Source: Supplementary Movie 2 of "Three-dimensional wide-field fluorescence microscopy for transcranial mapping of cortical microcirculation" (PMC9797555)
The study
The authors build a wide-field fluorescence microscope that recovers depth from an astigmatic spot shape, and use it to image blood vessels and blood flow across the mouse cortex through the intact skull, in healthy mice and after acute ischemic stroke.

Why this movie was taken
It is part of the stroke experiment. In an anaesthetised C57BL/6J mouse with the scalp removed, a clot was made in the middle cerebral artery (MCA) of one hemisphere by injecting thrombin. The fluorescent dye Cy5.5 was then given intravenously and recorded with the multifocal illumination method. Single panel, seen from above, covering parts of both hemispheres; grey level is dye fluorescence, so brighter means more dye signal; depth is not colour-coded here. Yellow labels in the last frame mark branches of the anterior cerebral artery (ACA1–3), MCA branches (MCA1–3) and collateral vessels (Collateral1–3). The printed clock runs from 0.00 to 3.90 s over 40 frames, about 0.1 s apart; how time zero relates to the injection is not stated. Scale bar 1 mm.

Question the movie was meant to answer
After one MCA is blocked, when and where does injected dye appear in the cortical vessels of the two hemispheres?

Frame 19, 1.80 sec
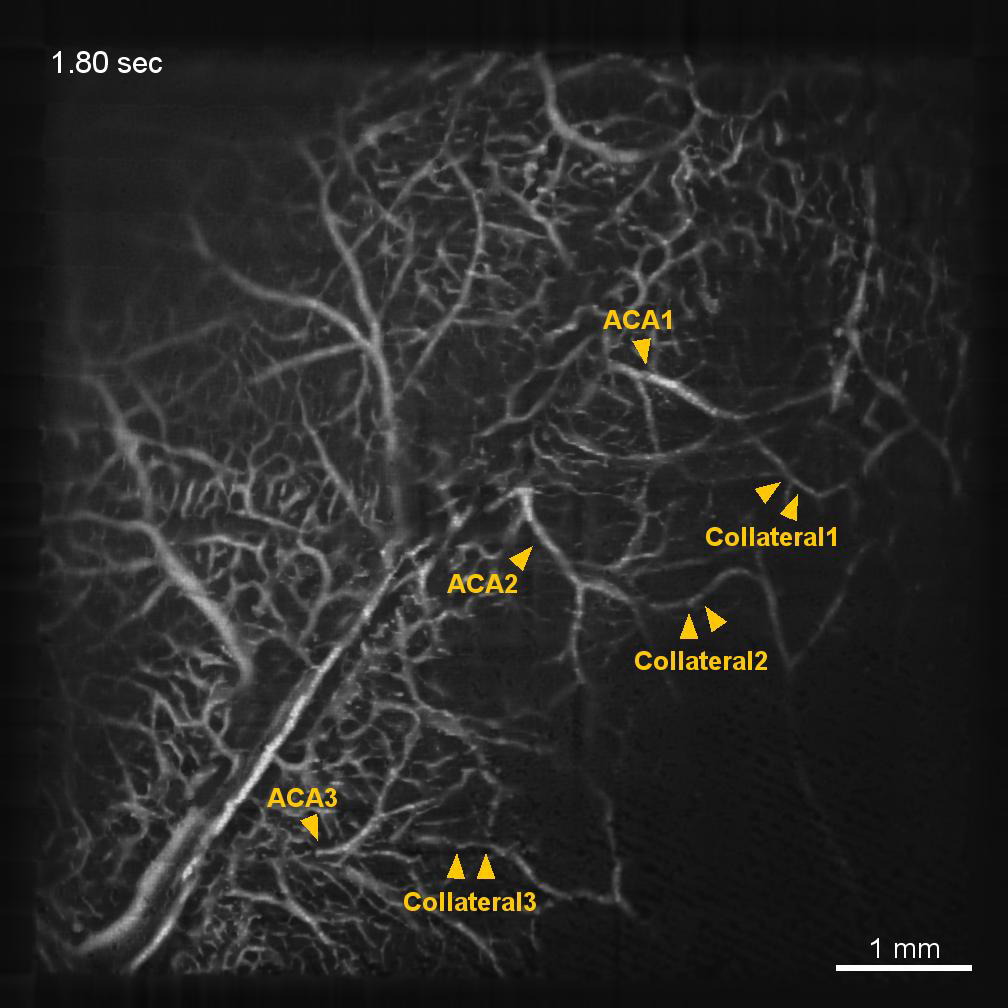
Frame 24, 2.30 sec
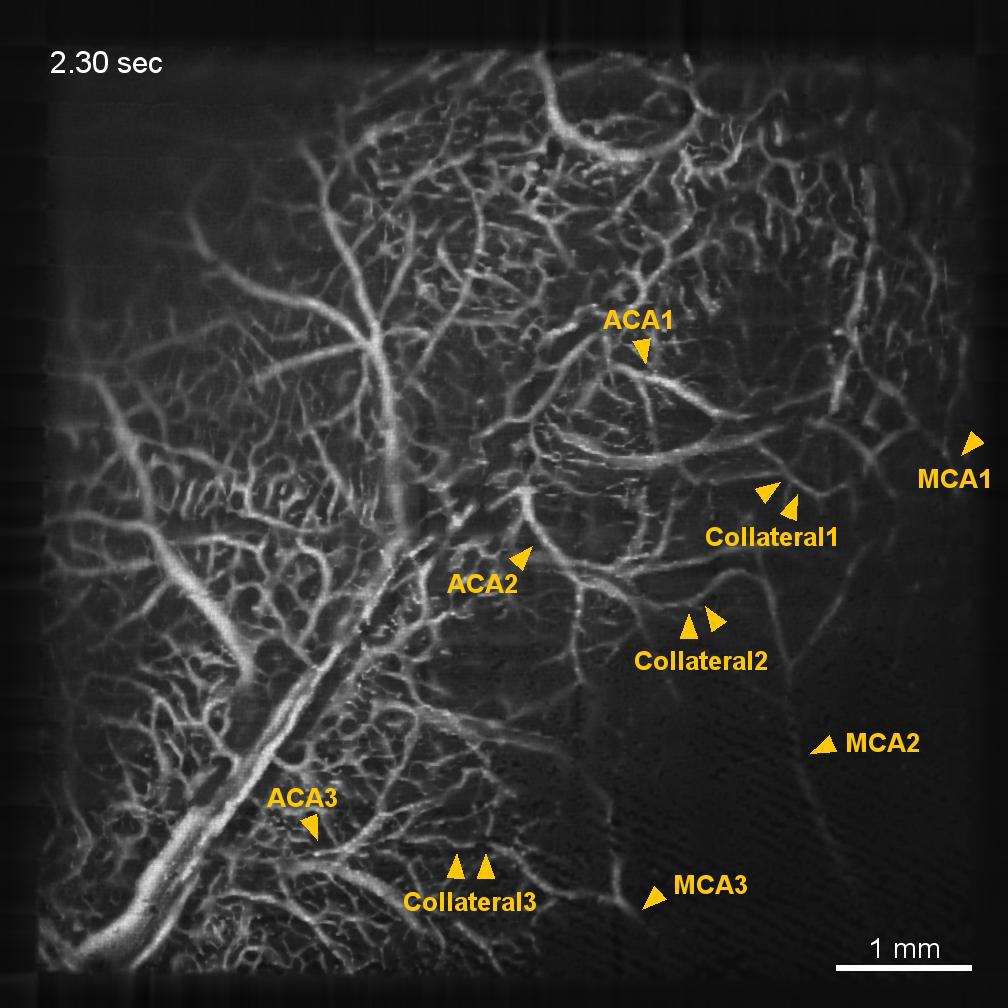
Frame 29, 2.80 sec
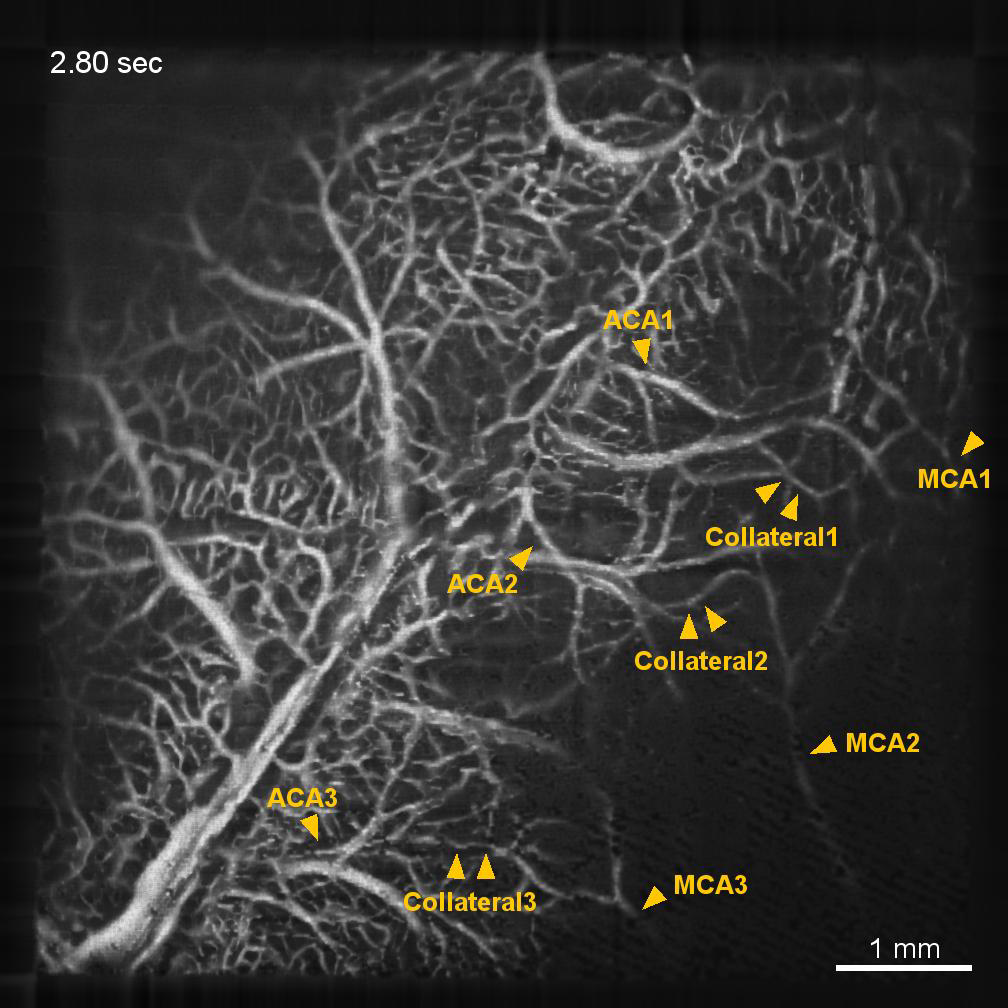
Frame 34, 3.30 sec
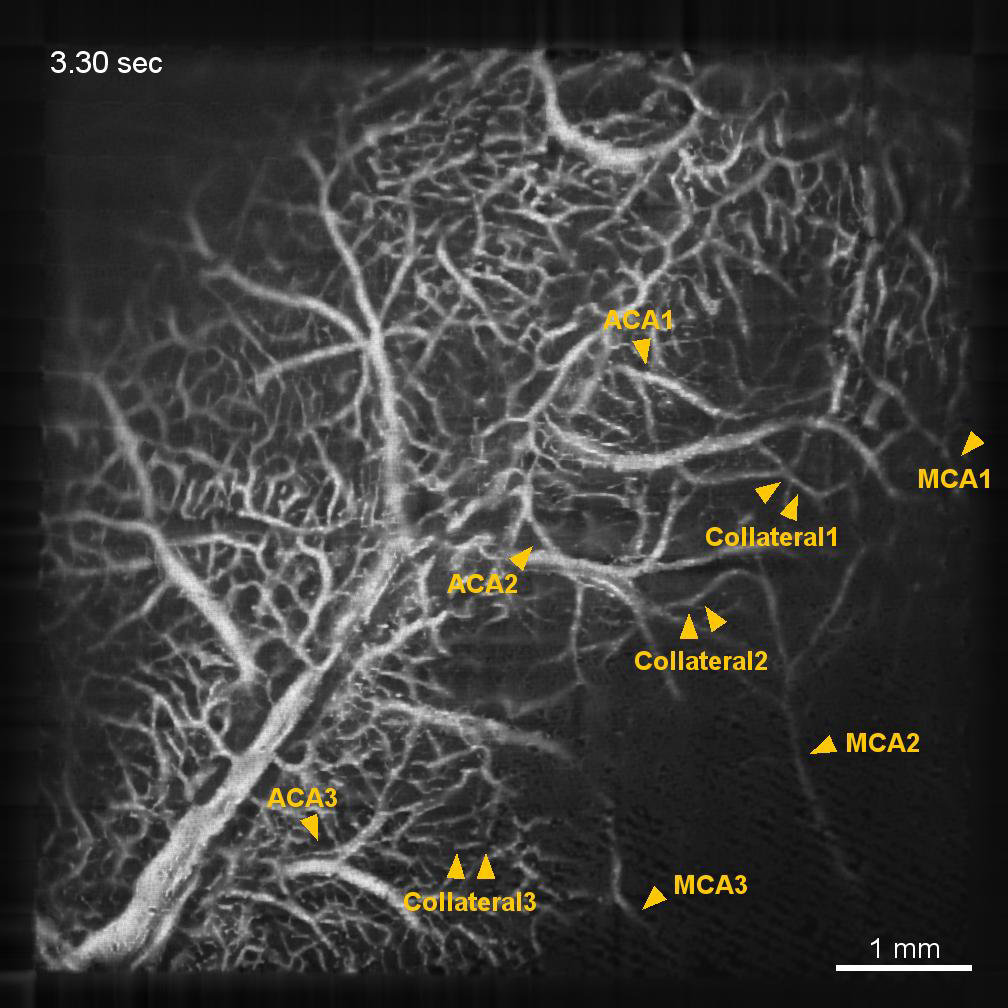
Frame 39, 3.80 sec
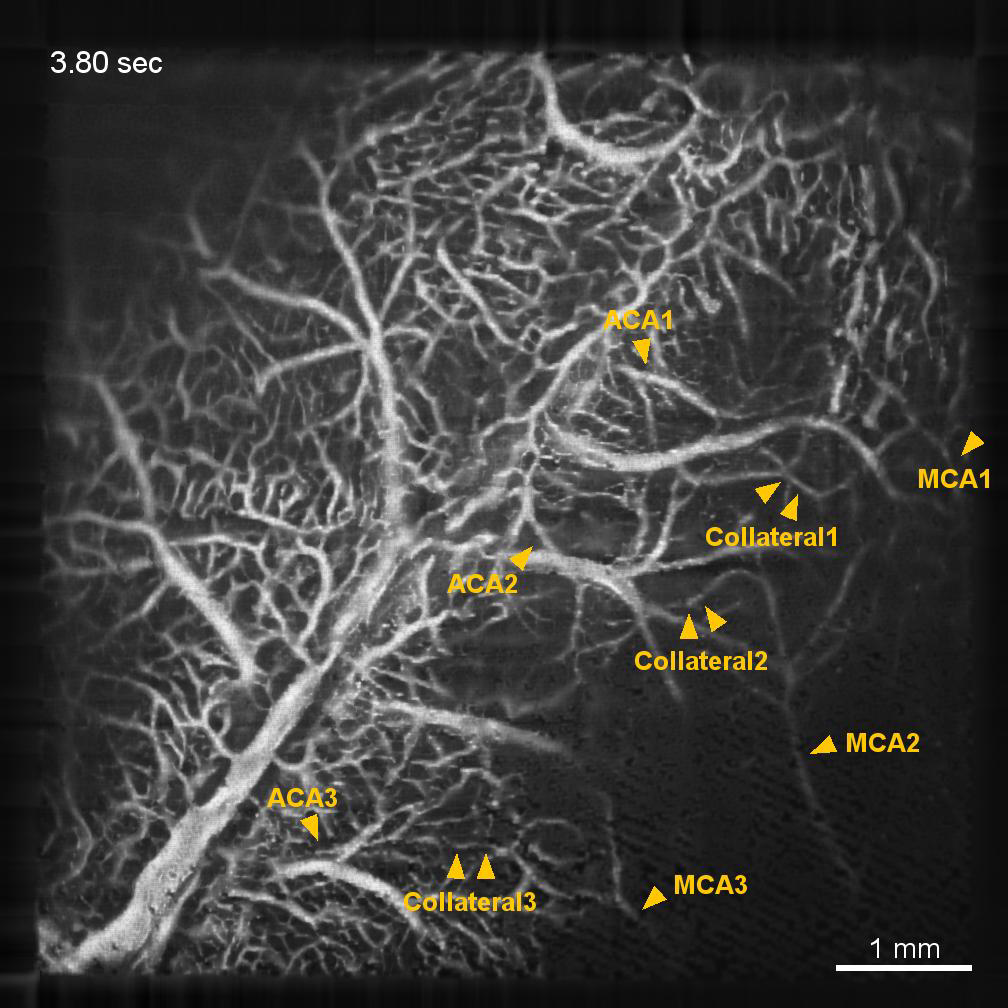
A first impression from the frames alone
A trunk leading toward the clot fills with dye although almost no outlet is visible. Seen: the MCA2 trunk becomes traceable by about 1.7-1.8 s, strengthens until about 2.8 s, then stays about level and much dimmer than the ACA stems. The cortex around it shows no fine network or vein apart from a few vessels at the fork. Established: a blind tube cannot fill by bulk flow, and diffusion of a small dye over 1-2 mm takes far longer than seconds. Inference: blood must leave the trunk through unseen branches or penetrating arterioles, leak past the clot, or slosh with the pulse and mix dye inward. The low plateau could mean mixing with undyed blood, perhaps from a meeting of collateral flow and residual flow from the MCA side. Greater depth or a thinner vessel would also look dim. The choice matters because hidden runoff would mean the core still receives some perfusion.

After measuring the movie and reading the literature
Artery beyond the clot fills from clot side
In one mouse with a blocked brain artery, one dim artery branch said to be fed backwards by neighbouring vessels seems to receive dye late and at its clot end first, which hints that some slow forward flow still reaches the stroke area.

This rests on one trunk, in one mouse and one movie. The direct tests of flow direction (red-cell or bead tracking, raw frames, more animals) cannot be run here.

The reader saw a dim artery, the MCA2 trunk, fill in dark cortex and asked how a vessel heading for a clot can fill with almost no outlet. The trunk is there. It is well above off-vessel noise, dimmer than the collateral arm that joins it, and lags that arm by 0.8-0.9 s. Two parts of the description need correcting. Its signal is still rising at the end of the clip. And it has an outlet: a side branch leaves about 0.25 mm below the fork and fills slightly after the trunk beside it. The paper marks this branch with arrows and shows it on its time-to-peak map.

The puzzle also assumed that dye enters from the fork. At 0.9-1.2 s the collateral arm has reached 52% of its later signal, the trunk just beyond the fork 2%, and the far end, toward the presumed clot, 15%. The far-first difference keeps its sign in 15 of 15 measuring settings and off-vessel noise does not reproduce it. It is faintly visible by eye.

Several measurements do not help. The near-fork and middle thirds show no lag, the middle-to-far lag is not distinguishable from zero, and a whole-trunk fit did not resolve a sign. The lead sits in the far third, in signals below 2 grey levels of a compressed movie, and laser speckle shows little flow there.

The best reading is slow forward flow from the clot side, meeting earlier collateral blood at the fork, with the side branch as one exit. Arrival order is seen; direction and source are inferred. The supply could be a leak past the clot or blood reaching an off-screen MCA junction. In the paper's longer recording the trace that best matches the trunk peaks near 5.3 s and then falls, which a blind tube would not do; the match rests on map colour.

So hidden runoff or residual flow is favoured over mixing in a blind tube. The authors read the same pictures as ACA blood feeding the MCA through collaterals, without testing direction in this trunk; that remains a live rival.

Slow forward flow surviving in MCA branches is already reported by two-photon imaging (PMC11526934), and the thrombin model often partly reopens (PMC3500336). This is a possible new case of a known kind, and a caution for this trunk: late dye there does not by itself show which end supplied it.

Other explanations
1. Retrograde filling from Collateral2 through the fork (the authors' reading, Fig 4h): predicts earliest dye beside the fork. Against: far third first and the 0.8-0.9 s step at the fork. For: the collateral arm is full first; near-fork and middle thirds show no lag, and weak contrast near the fork could hide early dye. 20%.
2. Filling from both ends, or nearly at once along the length: fits the unresolved lag fit and the flat near-to-middle timing; does not explain why the near-fork part has so little early dye when the arm is at 52%. 10%.
3. Blind tube with pulsatile mixing from the fork: predicts spreading from the fork. Against: order, visible side branch, the fall in Fig 4f if that trace is this trunk. 5%.
4. Dim only because deep or thin, timing normal: depth cannot delay a normalised curve by 0.8-0.9 s. Depth may explain part of the dimness. Rejected for timing.
5. The trunk is a vein: could also run clot-end first. Against: its time-to-peak colour matches neither the orange veins nor the blue late vessel, it joins the arterial fork, and a separate orange vein crosses there. 5%.
6. Compression or a reconstruction threshold hiding weak signal near the fork: off-vessel nulls do not reproduce the difference, but those nulls do not mimic thresholding of a dim vessel, so this is not excluded without raw data.

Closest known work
PMC11526934 (passages read): nearest. After permanent MCA occlusion in mice, two-photon shows most branches reverse, but some distal MCA branches keep forward flow, slower than their parent vessels and fed by parents with reversed flow. Same: slow forward flow surviving in an MCA branch. Left as new here: only that a branch displayed as collateral-fed in this paper appears to fill clot-end first, with collateral blood waiting at its fork.
PMC10621965 (passages read): simulated mouse networks; occlusion changes direction in collaterals and several surface arteries. Modelled, not seen.
PMC3500336 (passages read): thrombin MCA model, MRI; complete occlusion in 85% in the first hour, partial to complete spontaneous reperfusion in 80% over three hours. Makes a leaking clot plausible; no branch-level flow.
PMC7067739 (passages read): rat distal occlusion, immediate retrograde flow in MCA segments; opposite direction to that inferred here.
PMC4092233 (abstract only): thrombin model with spontaneous recanalisation.

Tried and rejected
Broken-line onset fits gave 1.25 s near the fork and 0.75 s at the far end, but dye rise is not linear (bright arteries fit at 0 s) so only the order is used; half-rise times in the same call differ less (2.4 s near, 1.8-2.3 s far). Whole-trunk lag fit: sign unresolved. Curve-lag fits: near versus middle not separable, middle versus far interval spans 0. The off-vessel 'ctrl' line and one vein line in a check were crossed by printed labels and dropped; labels were masked and off-vessel lines redone in checks. Sagittal-artery and Collateral2 paths in a check were misplaced or label-contaminated and not used. Positive control is weak: the right arm above the fork fits later farther from the fork (0.45 s/mm), the direction Fig 4h shows, but from three bins; the left arm fit (0.2 s/mm, expected sign) has a bootstrap range spanning 0. MCA3 was measured without a direction conclusion; MCA1 was not measured, so nothing is claimed for them.

